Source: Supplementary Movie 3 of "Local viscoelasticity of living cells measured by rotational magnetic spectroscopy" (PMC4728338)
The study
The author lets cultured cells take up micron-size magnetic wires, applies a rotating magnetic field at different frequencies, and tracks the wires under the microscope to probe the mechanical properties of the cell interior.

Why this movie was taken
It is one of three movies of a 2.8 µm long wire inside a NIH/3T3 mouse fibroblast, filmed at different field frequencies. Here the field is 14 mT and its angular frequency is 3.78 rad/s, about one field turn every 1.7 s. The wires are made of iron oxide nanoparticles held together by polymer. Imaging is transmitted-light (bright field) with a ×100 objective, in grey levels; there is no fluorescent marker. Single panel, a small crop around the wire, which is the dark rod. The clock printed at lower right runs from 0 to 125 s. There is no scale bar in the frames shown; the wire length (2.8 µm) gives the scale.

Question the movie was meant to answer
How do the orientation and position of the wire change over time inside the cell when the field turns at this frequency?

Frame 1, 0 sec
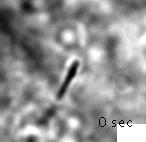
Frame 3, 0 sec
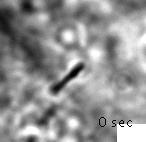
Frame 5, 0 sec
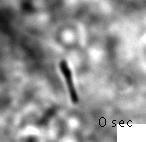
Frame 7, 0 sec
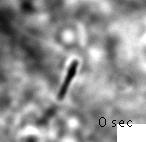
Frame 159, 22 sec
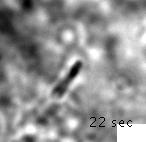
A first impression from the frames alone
Clockwise drift looks about twenty times faster than a passive fluid with the companion movie's critical frequency would allow. The notes measure about 430-440° of mean clockwise rotation in 125 s, or about 0.06 rad/s. In the standard wire model, mean rotation well above the critical frequency is about (critical frequency)²/(2 × field frequency), and to my knowledge a simple Maxwell fluid gives the same mean. With 0.15 rad/s from the companion movie and 3.78 rad/s here, that is about 0.003 rad/s, or only about 20° over the movie. Matching the observed mean would need a critical frequency near 0.7 rad/s. Only the 63-88 s pause comes close to the passive value. The cytoplasm may have become locally several times less viscous, the wire's site may differ, repeated shear may fluidise the network, or cell activity may add rotation. The notes used the fast swing to argue for elasticity but did not test the slow drift against the model.

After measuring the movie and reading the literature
Slow wire rotation fits a lossier passive cytoplasm
In one movie a magnetic wire inside a cell crept round about twenty times faster than the simplest fluid formula predicts, but passive materials that lose energy during each fast swing can give about that average speed, and only the stop-and-go pattern remains unexplained.

Two things should be said first. The critical frequency was never measured within this movie, and there are no recordings with the field off, reversed or changed, or with ATP depleted. Cause is therefore inferred.

Under a fast swing the wire's mean orientation creeps clockwise: 444 degrees in 124 s, 0.063 rad/s. The turn is real. The darker end follows it (98% of frames), the surroundings do not rotate, and the swing slows exactly as drift with the field requires (slope -1.02, r=-0.98). The simple viscous or Maxwell law gives 0.003 rad/s. Drift clearly exceeds this in 8 of 10 twelve-second windows; the other 2 lie in the pause. The only other asynchronous movie repeats it more weakly: 0.037 against 0.0095 rad/s, clear in 6 of 9 windows. Movie 1 is synchronous and cannot test it.

"Faster than a passive fluid allows" does not follow. By torque balance a passive liquid may drift up to its critical frequency; the small value holds only for a medium acting as one Maxwell element. The paper itself found that a single mode fails for the swings, yet used the single-mode law for drift. Holding the critical frequency at 0.15 and matching only the swings, all 39 matching passive models drifted at 0.040-0.069 rad/s in Movie 3 and 0.034-0.077 in Movie 2. Ordinary loss can thus supply the average.

Three measurements go against a complete passive account. The main movie drifts 1.7 times faster than Movie 2, whereas the models give about 0.8-1.2, though the measured ranges overlap. The spectrum closest to the paper's gives only 0.021-0.027 rad/s and swings too small. And no constant medium explains the stop-and-go: 0.144 rad/s at 25-62 s, then zero at 63-88 s, with a similar swing. Rates above 0.15 appear in 1 of 10 windows and vanish in 20 s windows, so I do not claim a breach of the passive ceiling. A higher local critical frequency is a serious rival: Movie 1 turns at 0.30 rad/s for 4 s, and Fig. 6a scatters several-fold.

The source paper plots average velocity with scatter, which it attributes to time-dependent viscosity and cell activity. By eye the movie lies several times above the plotted points and seems absent from them. The paper's Maxwell control obeys the simple law and its gel hardly turns. What is left as new is the size of the excess, its passive account, and an intermittency seen in two movies whose mechanism is untested.

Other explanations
(1) Higher local critical frequency (other site, time or cell). For: backgrounds differ between movies; Fig. 6a shows several-fold scatter of critical frequency at similar reduced length; Movie 1 turns at up to 0.30 rad/s for 4 s and 0.227 for 10 s without slipping, hard for a viscous medium with 0.15. Against as sole cause: the simple law needs 0.67 for Movie 3 and 0.28 for Movie 2, and cannot give 55-70 deg swings. About 0.25 as main cause, likely contributing. (2) Shear fluidisation/yielding. For: intermittent release, larger excess at higher frequency. Against: drift stops at 63-88 s under the same swing, and swing does not grow with drift (r=-0.11, -0.57). About 0.05. (3) Motor activity adding rotation. Drift is with the field in both asynchronous movies; untested. About 0.05 for the mean, more plausible for the intermittency. (4) Tracking alias, cell rotation, clock error: rejected. (5) Wire tilt or focus change, visible during the fast stretch, may alter drag; not quantified.

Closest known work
PMC4728338 (opened; the source and nearest paper): same wires and quantity; plots average velocity, acknowledges scatter from time-dependent viscosity. Left as new: the movie's 20-fold excess, its stop-and-go at steady swing, and that lossy passive models account for the mean. PMC13733821 (opened by keyword): same method in MDCK cells, Maxwell formulas for viscosity and modulus; passages read do not analyse asynchronous mean drift. PMC12848370 (opened by keyword): theory of magnetic microdiscs in viscoelastic media under rotating fields; passages read treat critical frequency, flipping and amplitude, not excess mean drift. PMC2850365 (seen in a check, not opened): active forces on magnetic endosomes. The group's earlier micelle work was not found, so absence in print is not established.

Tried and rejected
Axial unwrapping error: rejected by end polarity and swing-frequency relation. Cell rotation: rejected. Simulations in checks ran too few cycles and gave transient drifts, some above the 0.15 ceiling; discarded and replaced by a check (two halves of the average differ by at most 0.004 for Movie 3 and 0.008 for Movie 2). A check multi-mode runs used unfitted spectra; the fitted ones in a check reverse the earlier impression that multi-mode media fail. Checks matched peak-to-peak swing to a fitted sinusoid, a mismatch corrected in a check. Softening during fast drift: not seen; in Movie 2 swing tends to be smaller (r=-0.57). Wire length (median 37-41 px) is compatible with one wire but proves nothing.

